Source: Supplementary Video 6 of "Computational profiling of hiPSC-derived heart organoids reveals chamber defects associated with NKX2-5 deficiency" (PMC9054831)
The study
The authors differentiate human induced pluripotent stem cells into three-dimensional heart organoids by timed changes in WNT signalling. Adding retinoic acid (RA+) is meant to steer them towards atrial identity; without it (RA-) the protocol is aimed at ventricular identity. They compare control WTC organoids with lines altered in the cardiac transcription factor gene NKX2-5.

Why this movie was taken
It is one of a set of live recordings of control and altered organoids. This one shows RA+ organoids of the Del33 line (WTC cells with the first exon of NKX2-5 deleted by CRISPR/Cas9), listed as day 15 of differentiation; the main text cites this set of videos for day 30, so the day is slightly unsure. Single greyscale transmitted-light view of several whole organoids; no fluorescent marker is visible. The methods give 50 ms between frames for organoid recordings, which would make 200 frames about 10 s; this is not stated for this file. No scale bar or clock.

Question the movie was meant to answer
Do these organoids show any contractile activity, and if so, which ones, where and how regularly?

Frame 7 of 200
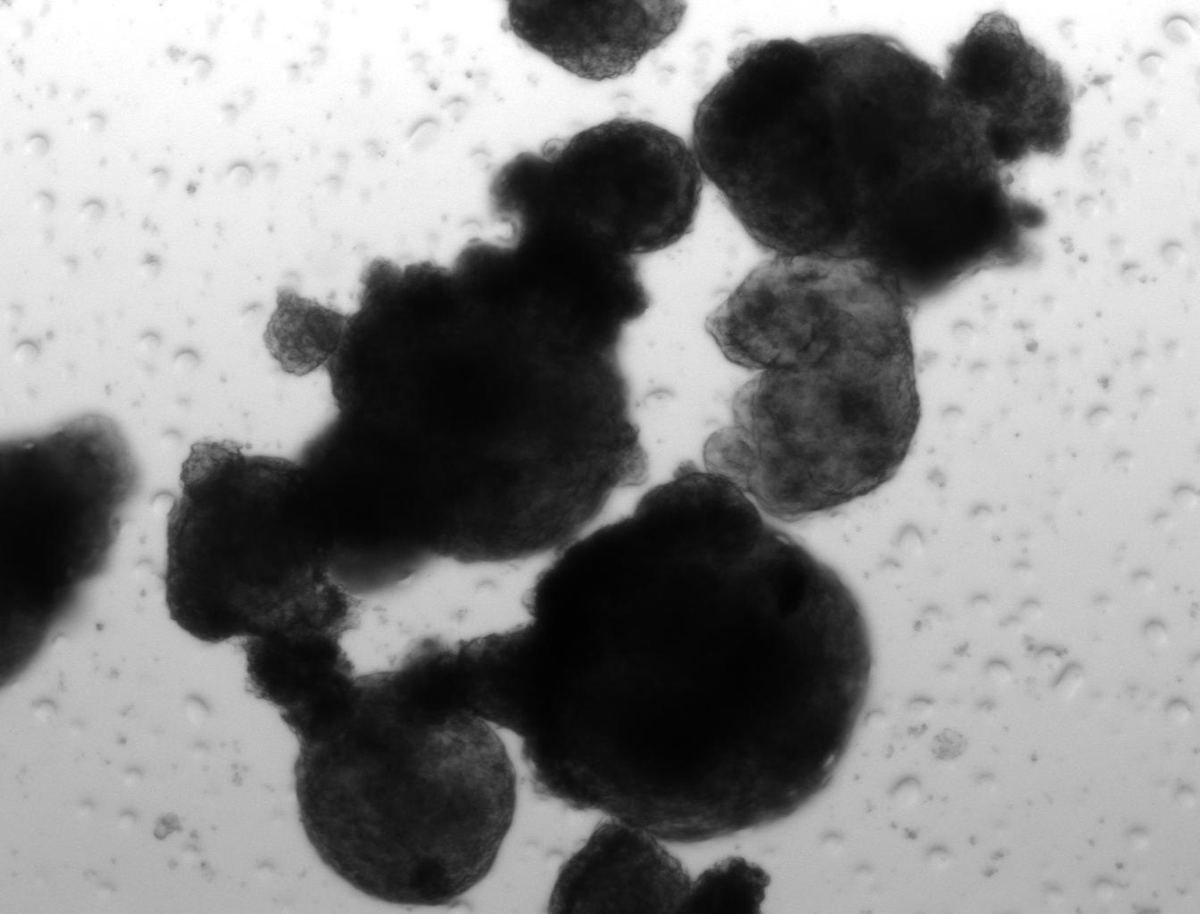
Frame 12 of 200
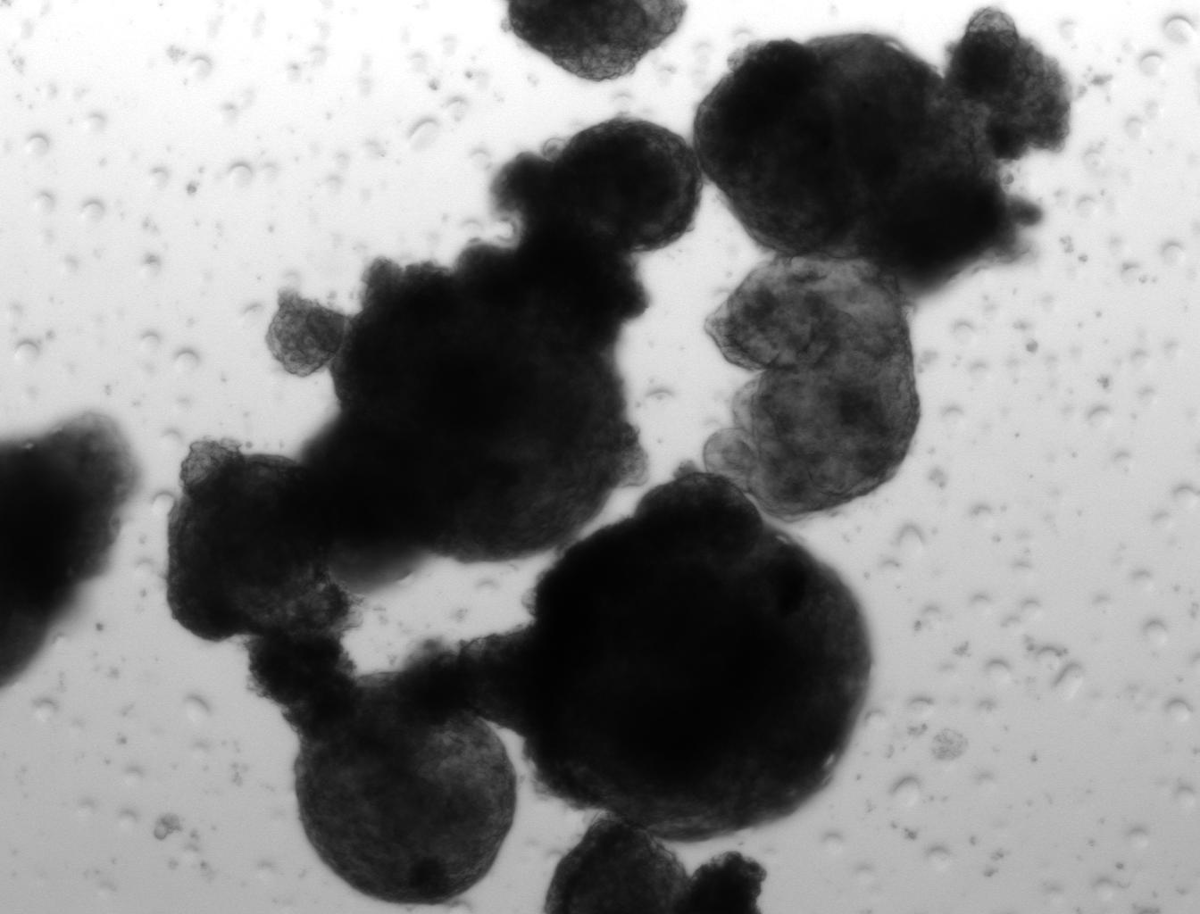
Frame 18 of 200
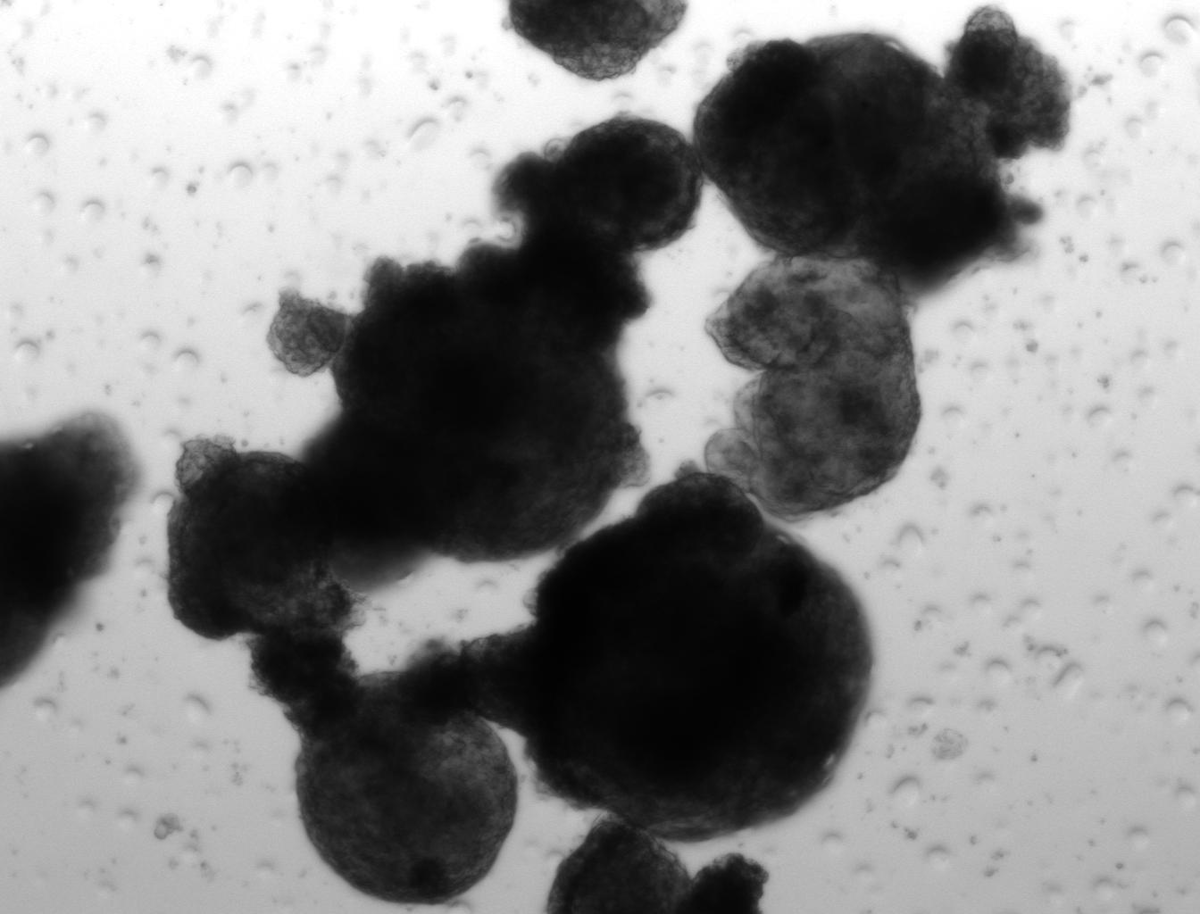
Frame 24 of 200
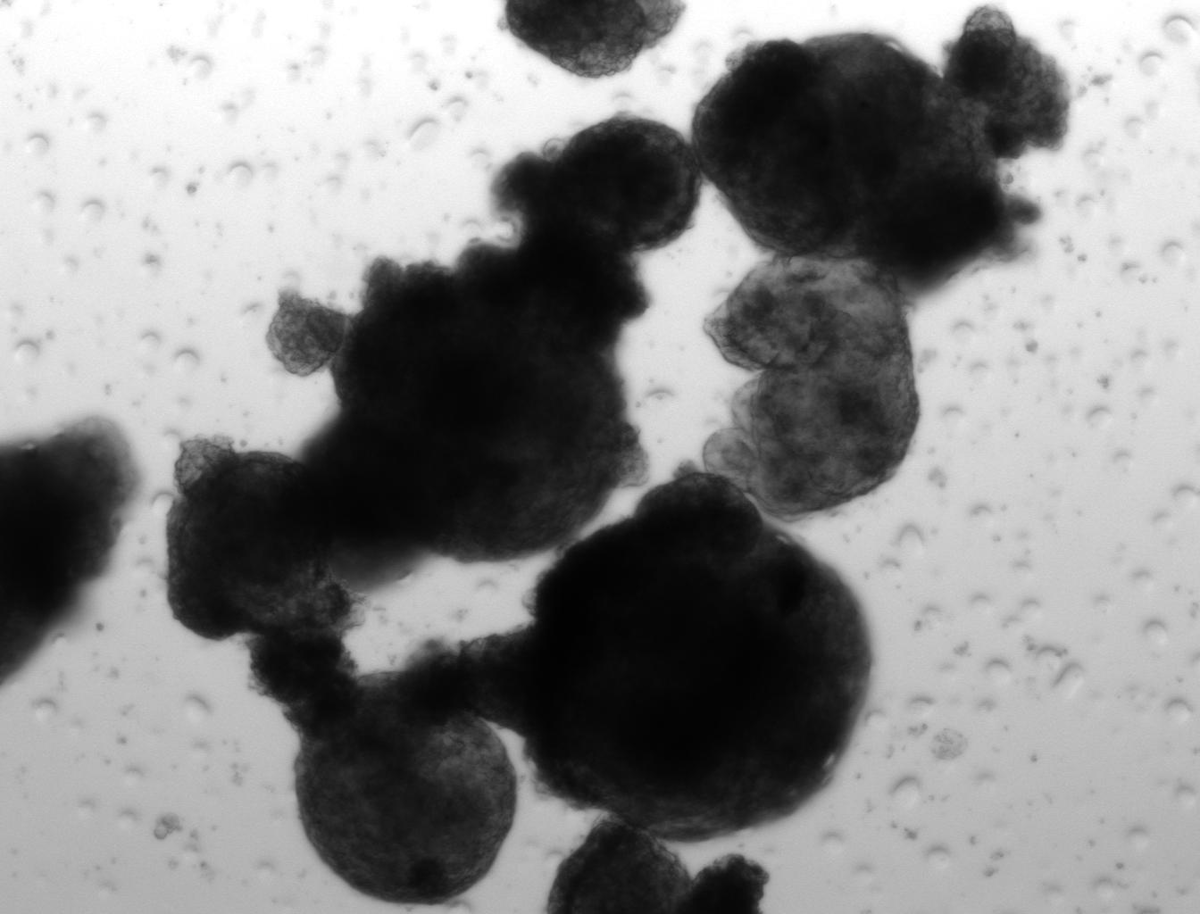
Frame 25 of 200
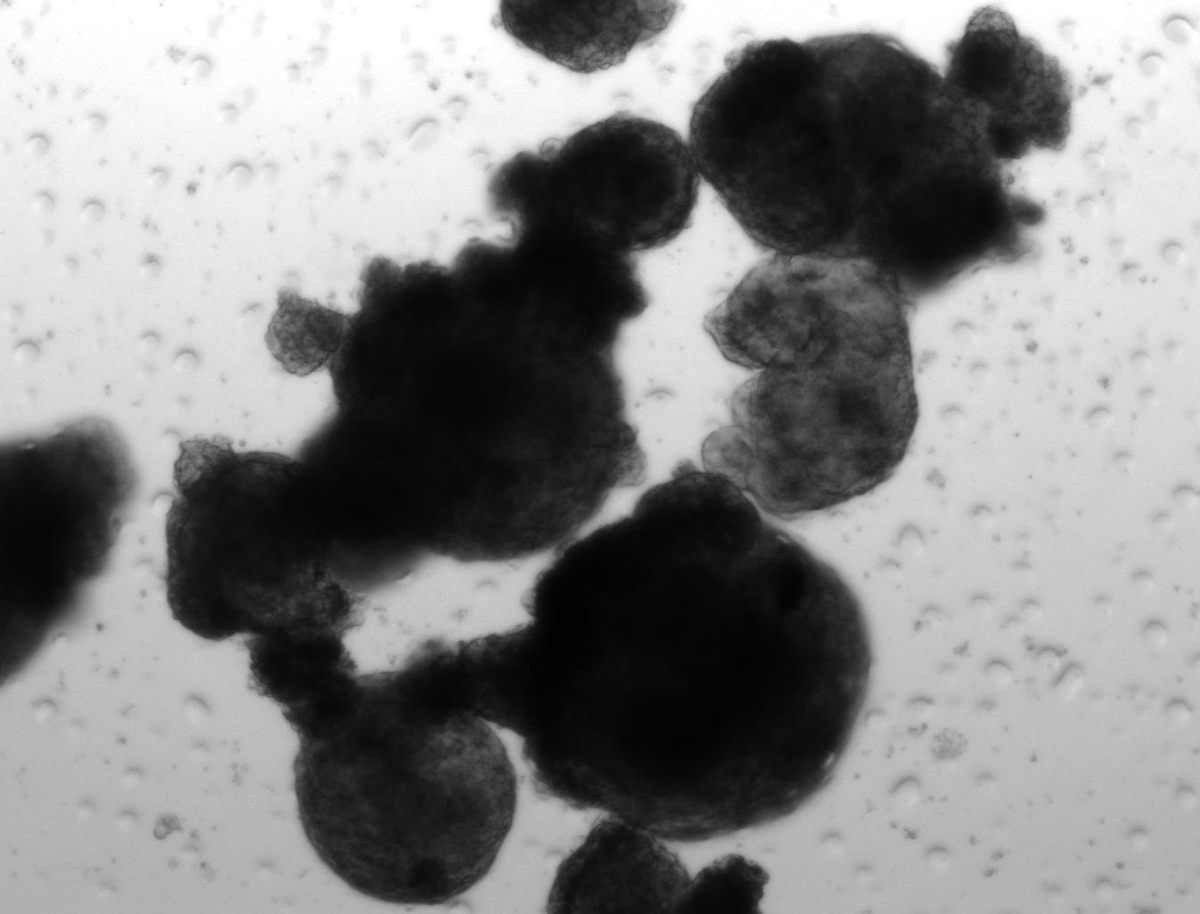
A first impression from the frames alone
Beat intervals alternate short and long instead of being steady. Seen: the kymograph through this bud shows nine twitches of nearly constant duration (about 5 frames), but their spacing is not uniform. From the noted beats (3, 25, 47, 73, 95, 121, 143, 168, 191) the intervals are 22, 22, 26, 22, 26, 22, 25 and 23 frames. From the second interval on, they go short-long-short-long to the end, with none at the mean of 23.5. At the methods' interval this is about 1.1 s versus 1.3 s. A dropped-frame or timing fault is unlikely, because in the same frames the left-margin organoid repeats every 23 frames and the upper-margin one every 30. Inference: this resembles period-two timing alternation, as when one pacemaker is advanced or delayed on alternate beats by a second focus or a neighbour, or when conduction from a focus to the muscle alternates. The notes say only that intervals are less even. Nine beats is a short record, so chance is not excluded.

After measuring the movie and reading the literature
One heart organoid beats with two interval lengths
One lab-grown heart organoid lacking part of the NKX2-5 gene leaves one of two distinct gaps between beats, about 22 or about 25.5 film frames, and in this record they mostly take turns, but nine beats from one organoid are too few to show a lasting rhythm or a cause.

First, what is missing. No longer recording, voltage or calcium image, isolated organoid or usable wild-type RA+ movie exists here, so persistence, cause and genotype are untested. One test also went against alternation: independent jitter around a steady beat gives an equally negative correlation between successive intervals in 12 to 20% of simulations.

Several organoids in this field beat with their own periods: about 23.0 frames at the left margin, 30.0 at the top, 33.8 for the large one, 21.6 for the middle one and 23.5 for the upper-right one. The claim concerns the last, one of six timed structures.

The observation holds. Its eight intervals are 22.2, 22.5, 25.3, 22.3, 25.6, 22.2, 25.8 and 22.4 frames. They form two groups, five short and three long, with a gap that smooth random variation rarely gives: p about 0.0001, or 0.003 in the least favourable measure, chosen after seeing the data. The left organoid stays within 0.2 frame over frames 22.5 to 183.5, so the camera clock is not the cause there. A strain measure shows the same nine beats. Beats after long intervals are slightly larger (5.6-6.1 against 4.7-5.7 px), not clearly so.

The order is weaker: S S L S L S L S. Permutation gives p of 0.02 to 0.056, counting 0.07. A lasting period-two rhythm is possible, not shown.

The mechanism cannot be told. A steady clock with alternating exit delay fits badly with two short intervals in a row (inference), and no sub-beat appears where the late beats were due. No neighbour arrives at a consistent phase, although the low-left lobe twitches in 5 of 5 short and 0 of 3 long intervals, which keeps mechanical coupling open. Activation order is below the frame rate.

None of five other movies repeats it. Three organoids in two of them are adequate tests and show no negative lag; one PM28 RA+ organoid has a weak gap (p 0.036) where its last two intervals are long. Video 3 has six intervals with a non-significant negative lag (-0.57, p 0.24). The wild-type movies are not testable.

The paper reports rates, not regularity, and shows no Del33 RA+ trace. Its rates do not fit 50 ms per frame, so the reader's 1.1 and 1.3 s are unsafe. The nearest paper opened already explains alternating intervals by phase resetting from a second oscillator. What remains new is one short, unexplained example.

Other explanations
1. Two lengths in chance or irregular order. For: S S start, 4 of 56 orderings, jitter null p 0.12-0.20. Against: permutation p 0.02-0.056. Not excluded; 0.65.
2. Neighbour pushes or pulls reset the beat. For: contact and passive motion are visible; the low-left lobe twitches once in 5 of 5 short and 0 of 3 long intervals (1/56 = 0.018, but one of five neighbours tested; its 43-frame period is near the two-beat period of 47.7, so this can arise by coincidence). Against: its phases in the short intervals spread from 1 to 22 frames; the large organoid pushes in 3 of 3 long but also 2 of 5 short intervals, and in the last long one only after the beat was overdue; middle, top and left organoids do not separate long from short. About 0.1; not excluded.
3. One fixed clock with alternating exit delay or Wenckebach grouping. Against: two short intervals in a row; implied clocks 15.9 and 17.5 frames disagree; no sub-beat seen at the times due. These are inferences, and a drifting clock would weaken them. About 0.1.
4. Initiation site alternates. Not resolvable: lags between parts are below one frame and unsorted. Not excluded.
5. Acquisition or tracking fault. Excluded for frames 22.5-183.5 by the left organoid; about 0.02.

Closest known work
Nearest, opened in passages: PMC12900431, phase resetting in human iPSC cardiomyocyte spheroids; stimuli shift the next beat, give locking patterns, and modulated parasystole explains bigeminy. Same: human spheroid and interval patterns from a second oscillator. Different: imposed stimuli and patient ECGs. Left as new: only one short example of unstimulated two-length intervals in an NKX2-5-deleted organoid.
PMC6773847 (opened, passages): beat rate variability of human ES and iPS clusters; most Poincare plots are ellipses. Differs: no two-cluster alternation in the passages read.
PMC8178324 (opened, passages): interval CV in clusters. Differs: no order of intervals.
PMC6403385 (not opened, abstract): interval scaling in hiPSC-CM aggregates.
PMC10185342 (not opened, abstract): nkx2.5 as a repressor of pacemaker identity in zebrafish atrium; a lead only.

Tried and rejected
Repeated frames: none. Drift: background patch stays within about 0.2 px of its median. Passive pushes: removed by differential and strain measures. Amplitude or duration alternans: none clear. Sub-beats at the times due: none seen. Neighbour phase: no consistent one. Activation order: not resolvable. Other structures in the main movie: no significant clustering or negative lag, though top, large and low-left have only 4-5 intervals. Video 5 beat picking was wrong on double-humped beats and was redone. The redone Video 4 lower pick missed a beat, so a check is used. Video 5 lower organoid and Video 3 middle organoid were too noisy to time. Side observation, not pursued: the low-left lobe beats once per two beats of the adjoining middle organoid (about 43 against 21.6 frames).

